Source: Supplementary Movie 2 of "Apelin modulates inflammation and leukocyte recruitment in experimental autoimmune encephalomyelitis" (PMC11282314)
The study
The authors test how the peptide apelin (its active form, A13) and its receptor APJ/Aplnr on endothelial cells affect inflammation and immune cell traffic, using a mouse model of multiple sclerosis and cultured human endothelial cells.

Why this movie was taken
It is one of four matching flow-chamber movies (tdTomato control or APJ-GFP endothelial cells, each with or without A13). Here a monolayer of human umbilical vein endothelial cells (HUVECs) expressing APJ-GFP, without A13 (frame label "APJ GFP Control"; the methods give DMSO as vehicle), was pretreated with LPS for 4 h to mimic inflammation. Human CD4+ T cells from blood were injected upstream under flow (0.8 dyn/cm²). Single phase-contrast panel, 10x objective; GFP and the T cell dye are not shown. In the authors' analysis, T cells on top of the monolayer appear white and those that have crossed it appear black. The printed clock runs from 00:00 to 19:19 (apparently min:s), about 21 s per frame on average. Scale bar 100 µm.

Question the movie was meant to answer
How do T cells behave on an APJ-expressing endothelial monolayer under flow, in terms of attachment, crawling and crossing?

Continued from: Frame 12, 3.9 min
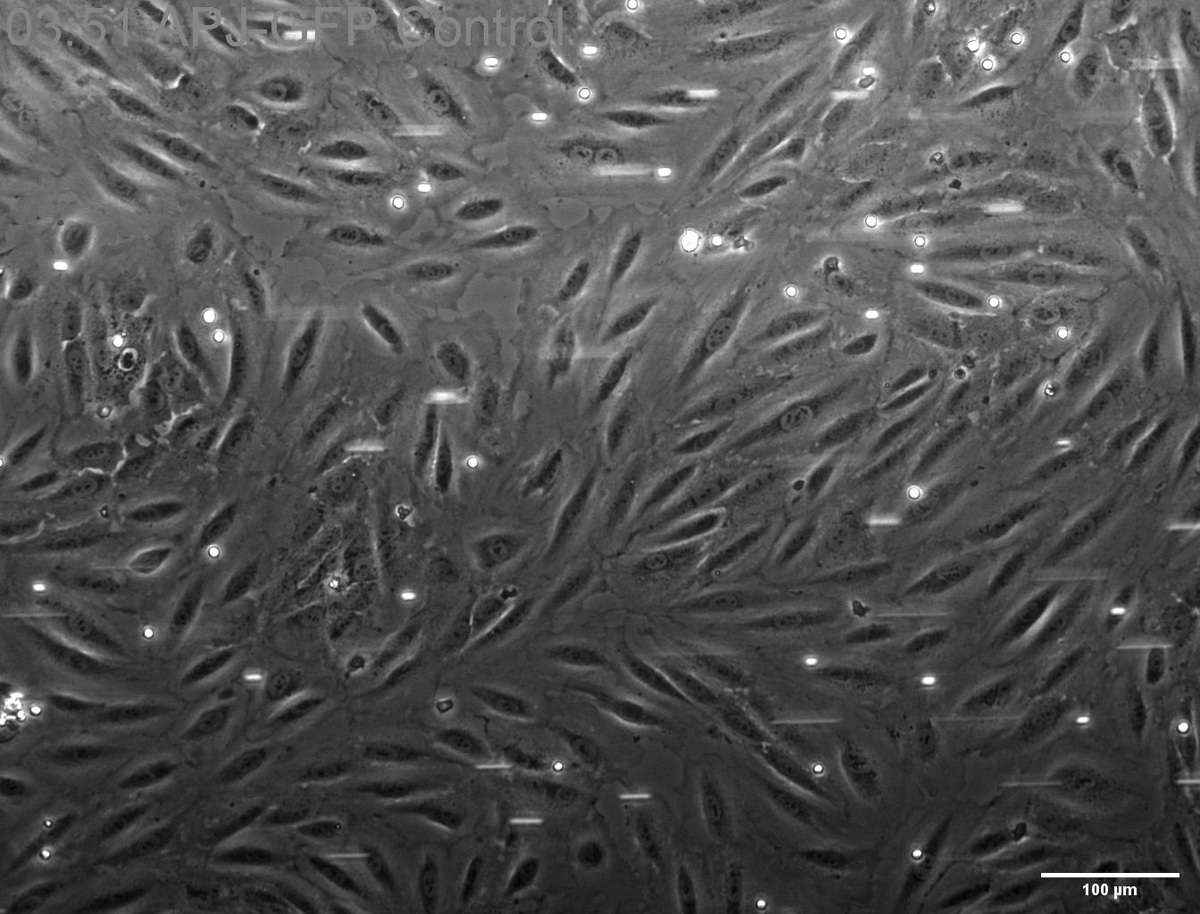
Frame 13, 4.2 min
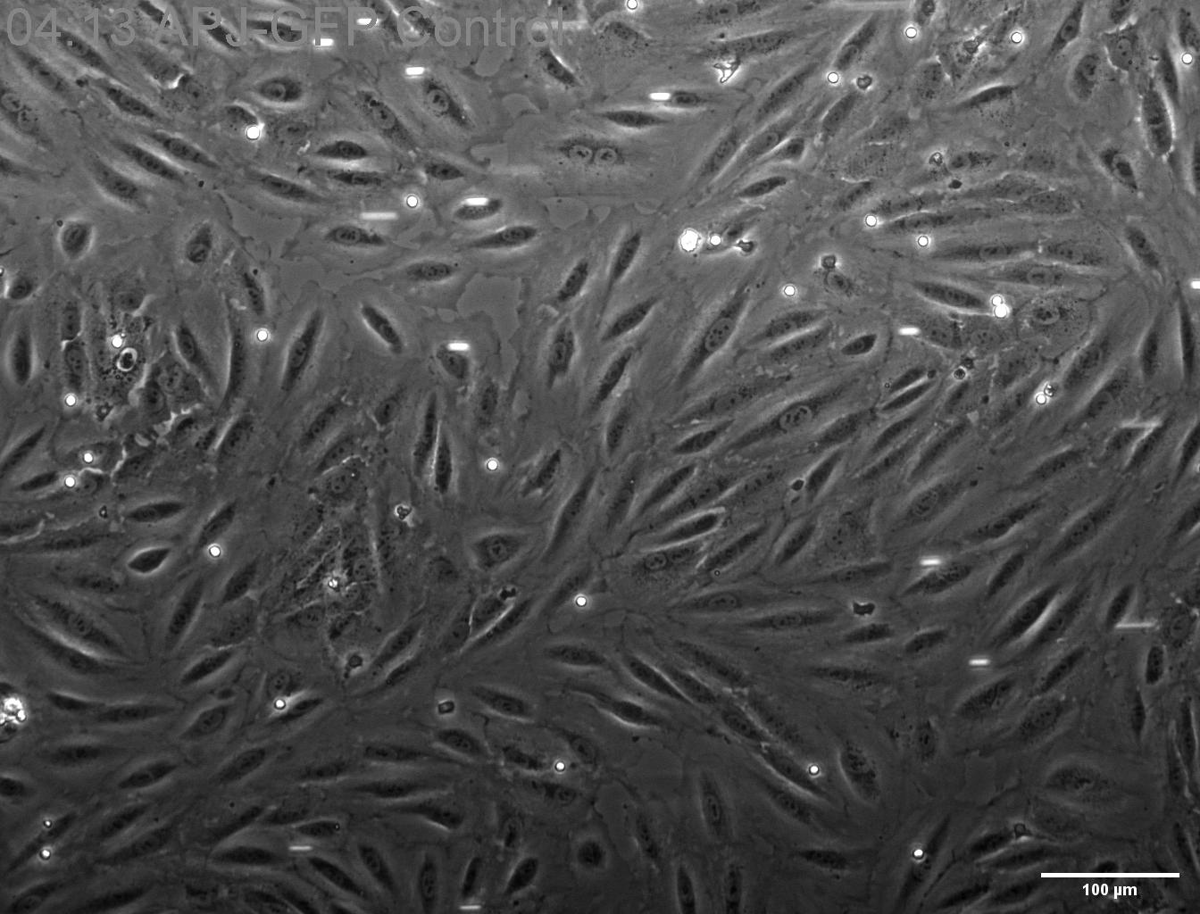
Fewer T cells are now passing over the endothelium, while a firmly held subset is building up. Flow streaks have roughly halved since 3.9 min, and the long, faint ones have become scarce. The densest part of the injected bolus has probably passed, although an uneven stream of cells could look the same.

About ten round T cells remain within roughly 4 µm of their earlier places, more than in previous intervals, as expected when integrin-mediated arrest outlasts the first brief bonds. Two likely matches over the patchy part of the sheet moved about 10 and 15 µm downstream without flattening, consistent with slow rolling or slippage. Many others left, but several new round cells have arrived.

Beside the persistent bright clump, a grey cell has become darker and more irregular while another dark-bodied cell to its right now looks more compact. These shape changes suggest active actin remodelling, perhaps early crawling, but neither cell has clearly travelled or crossed. The HUVEC sheet and its gaps are unchanged.

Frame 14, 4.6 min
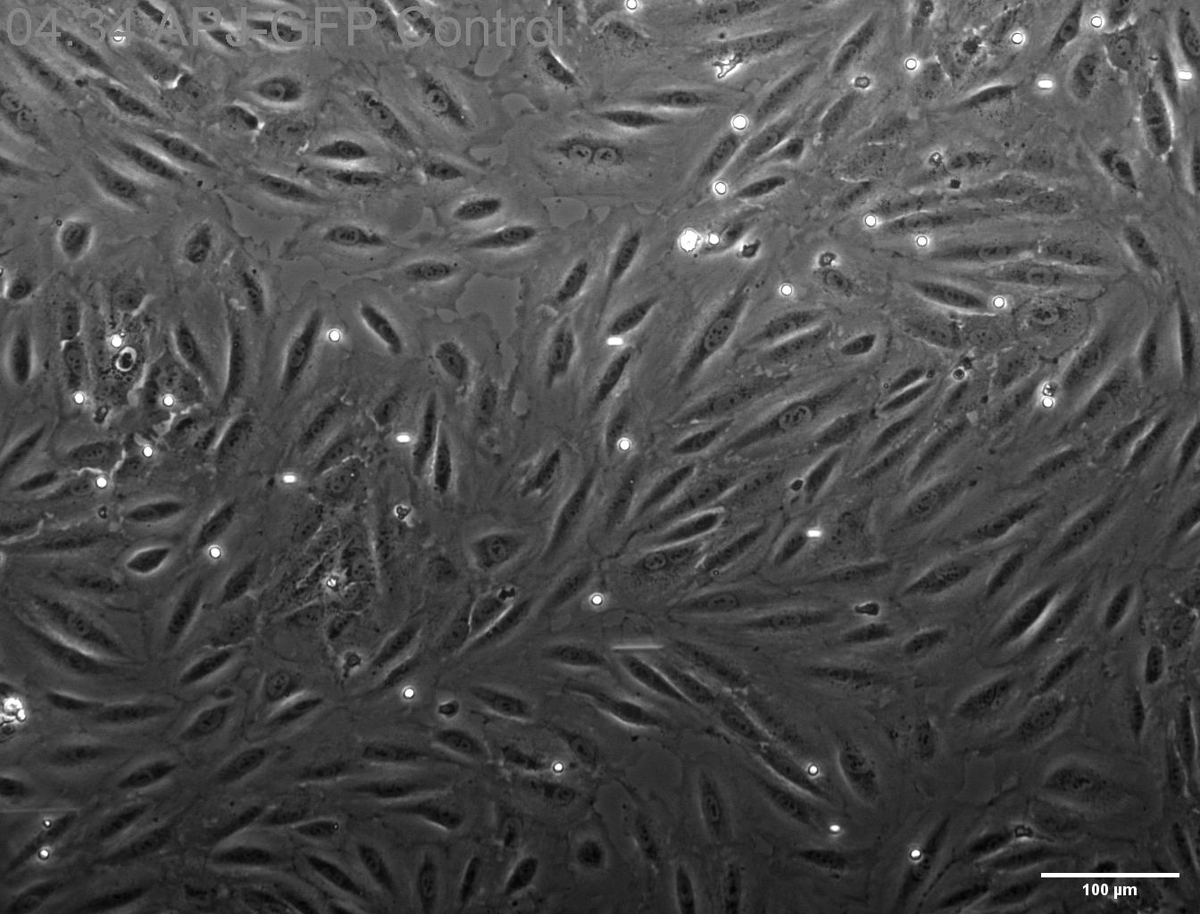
The inflamed endothelium keeps its firmly held T cells while the supply from the stream thins further. Flow streaks are again roughly halved, supporting passage of the bolus. One streak is still about 35 µm long, so flow has not stopped. About a dozen round T cells stayed within about 3 µm of their earlier places, consistent with integrin-mediated arrest.

Weaker attachments continue to slip. Probable matches moved about 6, 12 and 23 µm downstream; one more may have rolled about 50 µm across the patchy area, though that match is uncertain. One of two touching T cells over the right-hand sheet has gone while its partner stayed, so neighbouring cells differ in hold.

Among dark T cells, the one right of the persistent clump has become more compact and shifted a few µm, and another over the lower right sheet has lengthened. This may be early actin-driven crawling, but reshaping in place could look alike. Crossing is not demonstrated, and the HUVEC sheet is unchanged.

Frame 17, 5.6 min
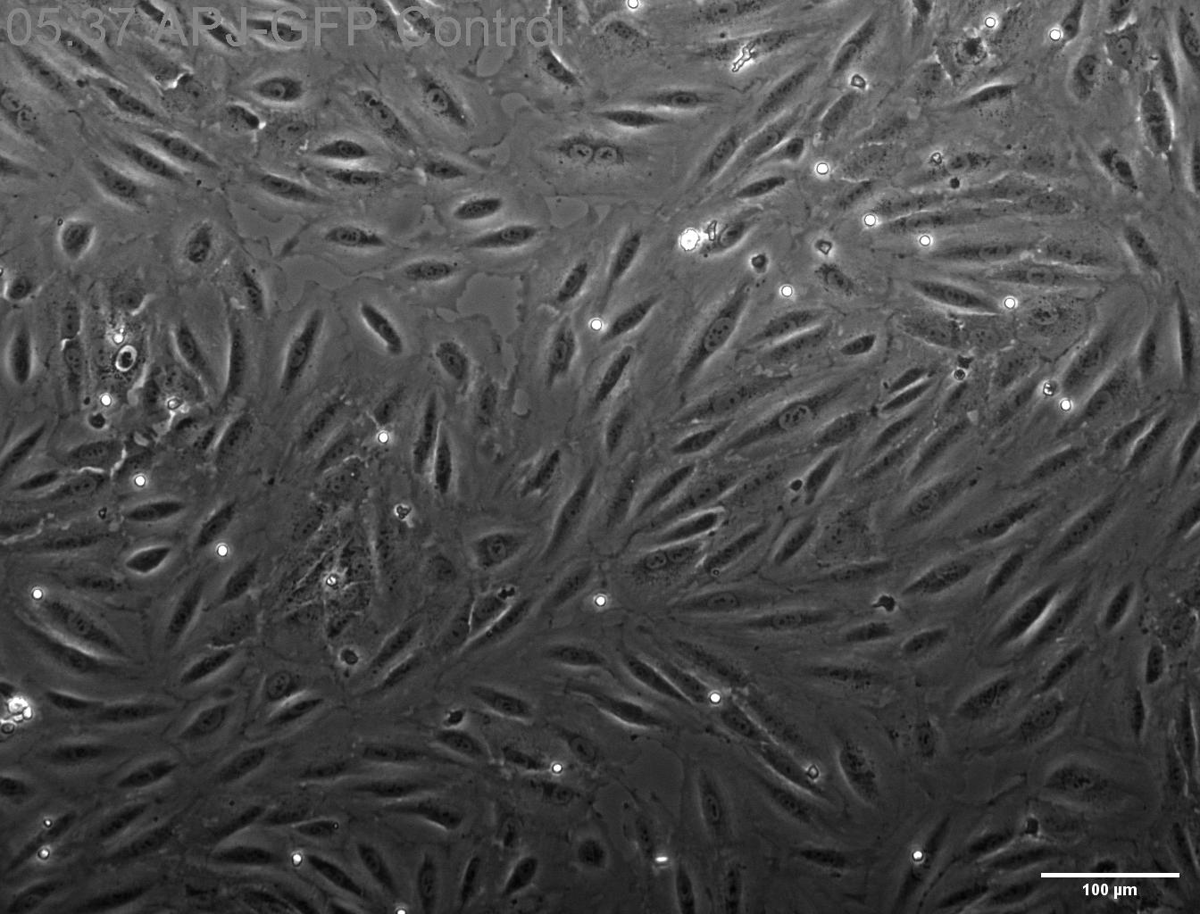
Captured T cells are moving on from arrest, and several now crawl over the endothelium. At least four dark cells shifted progressively by about 9 to 14 µm in one minute while changing outline, a typical T cell crawling speed. One of two near the persistent clump moved obliquely downstream, while the other went almost straight across the flow. Passive dragging would not produce this spread of directions, so actin-driven migration on LFA-1 or Mac-1 bound to ICAM-1 is likely.

Two round cells, one in the patchy left area and one in the lower right sheet, turned grey in place between 4.9 and 5.3 min; the cell touching the clump probably flattened too. Whether any dark cell lies beneath the sheet remains unproven.

Flow streaks are now rare. About eight round cells held within a few µm, while one probable match covered about 190 µm at roughly 3 µm/s, consistent with slow rolling. The HUVECs stay intact.

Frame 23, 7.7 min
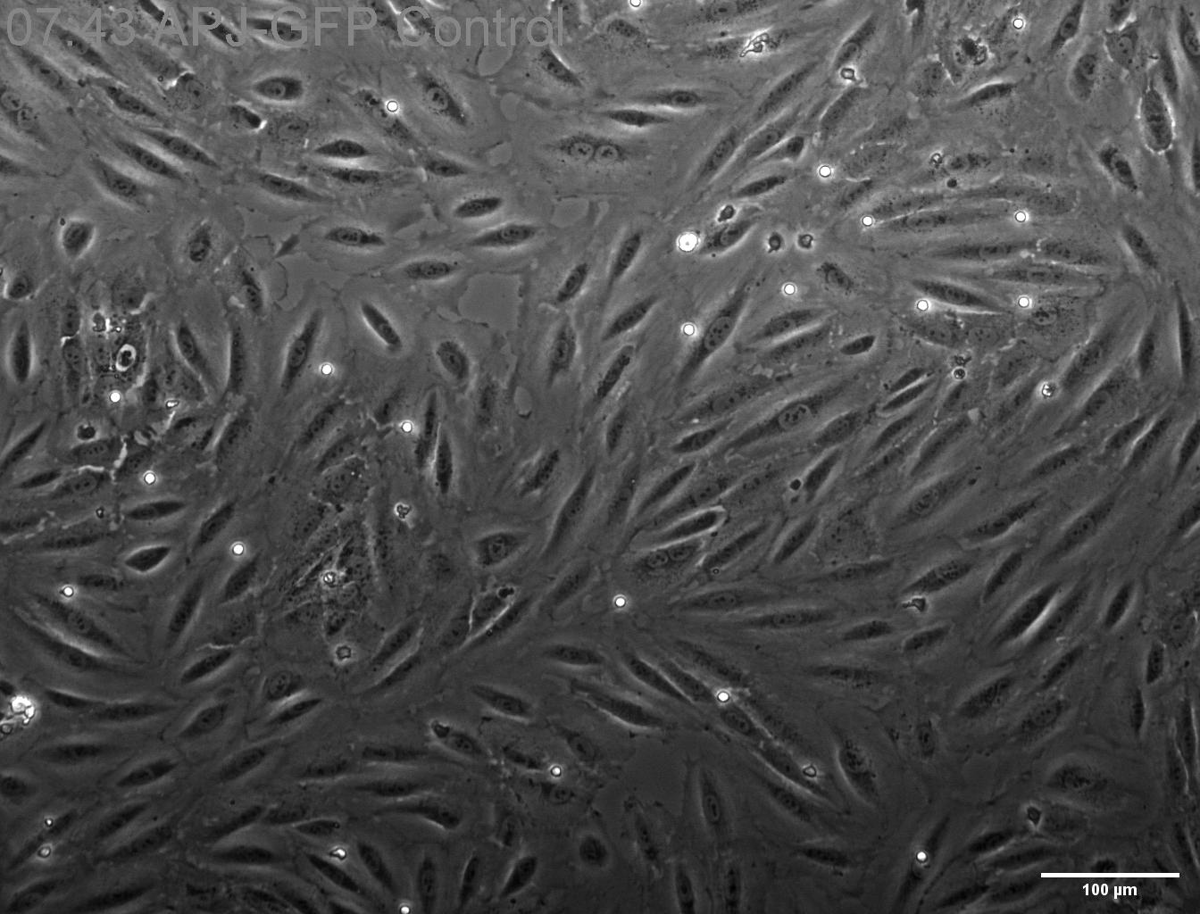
T cells on the inflamed endothelium have split into active crawlers and round cells that still yield to the flow. Near the bright clump, two dark cells converge over two minutes. One advances about 14 µm upstream, which shear alone cannot explain, supporting actin-driven crawling, probably on LFA-1–ICAM-1. Another, over the right-hand sheet, crawls about 23 µm downstream and gains a bright edge. Dark contrast may therefore reflect spreading or a reversible shape change; no crossing is demonstrated.

At least five round cells instead creep about 10 to 22 µm, all downstream, suggesting bonds that slowly slip and re-form. Several others hold within a few µm. Late arrivals travel in stops and starts: one pauses in the patchy left area for about a minute, then probably jumps 70 µm in 21 s, as expected of rolling between brief arrests.

In the lower left, one T cell slips about 30 µm, stops for roughly a minute, then loses its round halo, probably starting to spread. The HUVEC sheet stays intact.

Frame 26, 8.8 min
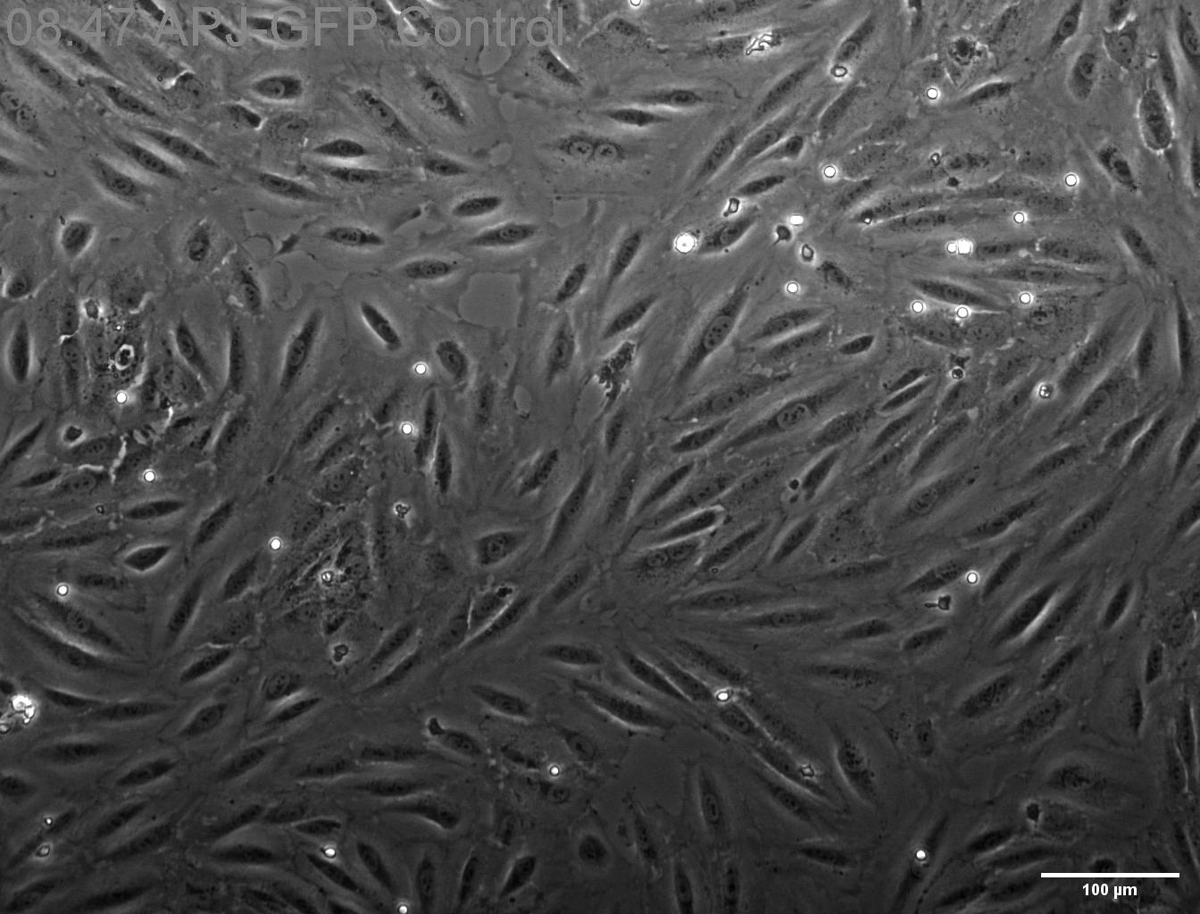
T cells on the endothelium keep crawling, and two now probably begin to cross. A round T cell at the tip of a spindle-shaped HUVEC loses its bright disc stepwise in place: only a dot is left by 8.4 min, and a dark body is spreading around it. In the patchy left area, a flattened cell beside a bright endothelial border shrinks in the same way and is nearly all dark by 8.8 min. In such assays cells above the sheet look phase-bright and those below it phase-dark [PMC4155837], so early diapedesis is likely, though spreading on top is possible.

Elsewhere darkness reverses: a third cell beside the persistent clump regains a bright body. The two converging dark cells separate across the flow, by about 9 and 7 µm, and a lower-right crawler advances about 20 µm downstream while lengthening and shortening. One probable roller covers about 95, 74, then 28 µm per frame, slowing after reaching a held T cell.

The endothelium also changes. Near the centre, one HUVEC turns ragged and granular at 8.4 min and draws back, opening a smooth gap at its lower end, probably because it is dying. A bright cluster lodges to its right.

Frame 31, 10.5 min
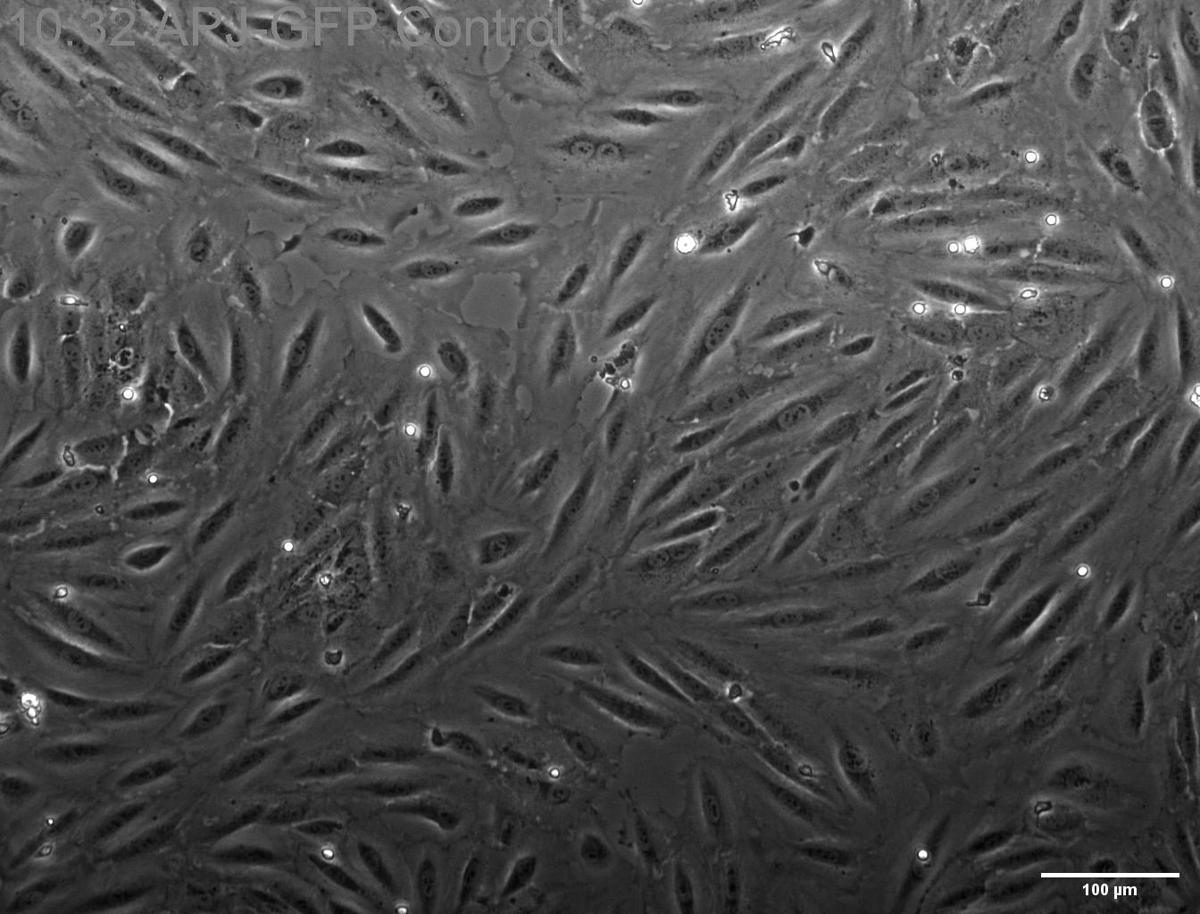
T cell fates on the endothelium diverge further: some round cells flatten and crawl, while others lose long-held grips. One round T cell over the right-hand sheet became elongated within 21 s at about 9.8 min without being swept away, as expected of integrin-driven spreading. Another, at the upper edge of the sheet, already flattened, moved about 16 µm obliquely upstream, so it is crawling. By contrast, two T cells that had held or only crept for about a minute then travelled about 60 to 140 µm per 21 s downstream, still round, so arrest without spreading remains reversible.

Both crossing candidates, at the spindle-shaped HUVEC's tip and at the left endothelial border, are now dark, nearly halo-free bodies and have shifted about 10 µm. This strengthens the case for crossing without proving it: the upper dark cell near the persistent clump turned bright-edged, then dark again, and a dark crawler at the left became bright-edged. A lower-right crawler advanced about 30 µm downstream.

The collapsing HUVEC near the centre now bulges into round blebs, as in apoptosis, and the gap beside it persists. The rest of the sheet holds.

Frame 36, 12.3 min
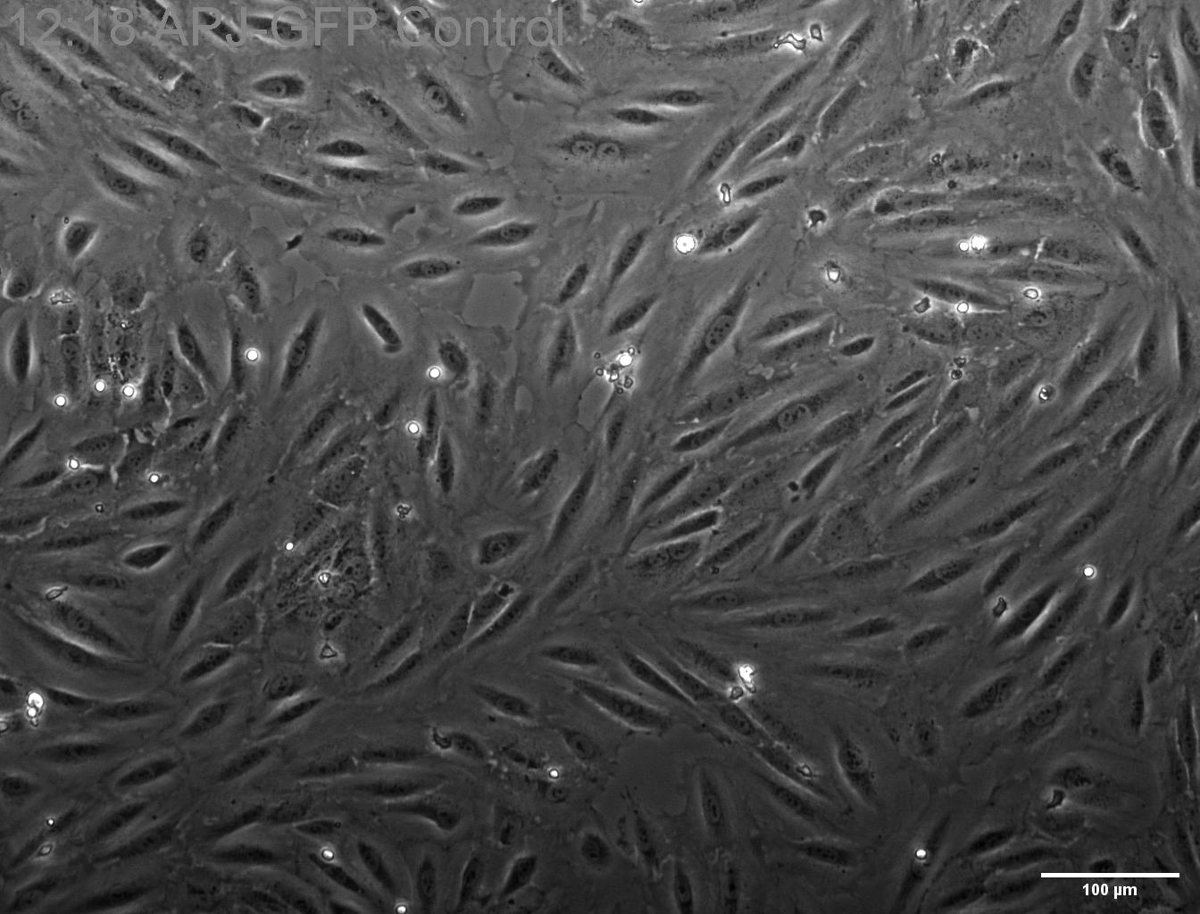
The captured T cells keep switching between arrest, flattening and rounding, each at its own pace. Of two T cells held side by side over the right-hand sheet, one stays round while its partner, bright until about 11.6 min, turns grey and then dark and irregular in place. Neighbours under nearly the same shear thus differ, probably in their own integrin and actin activation. A cell near the left edge also flattens, shifting about 6 µm upstream.

Darkness still does not prove crossing. A left-hand crawler that had been dark since about 4 min becomes bright-edged and, by 12.3 min, round and bright again. The upper dark crawler near the persistent clump travels roughly 15 µm obliquely, turns bright-edged, then dark again. The two earlier crossing candidates, in contrast, stay dark. At the top of the sheet, two flattened cells approach one another, one moving against the flow, which requires active crawling.

Weak holds still fail: one round cell rolls about 50 to 60 µm per frame downstream, and two others leave the right-hand sheet. The dying HUVEC near the centre brightens as its blebs round up, with its gap still open.

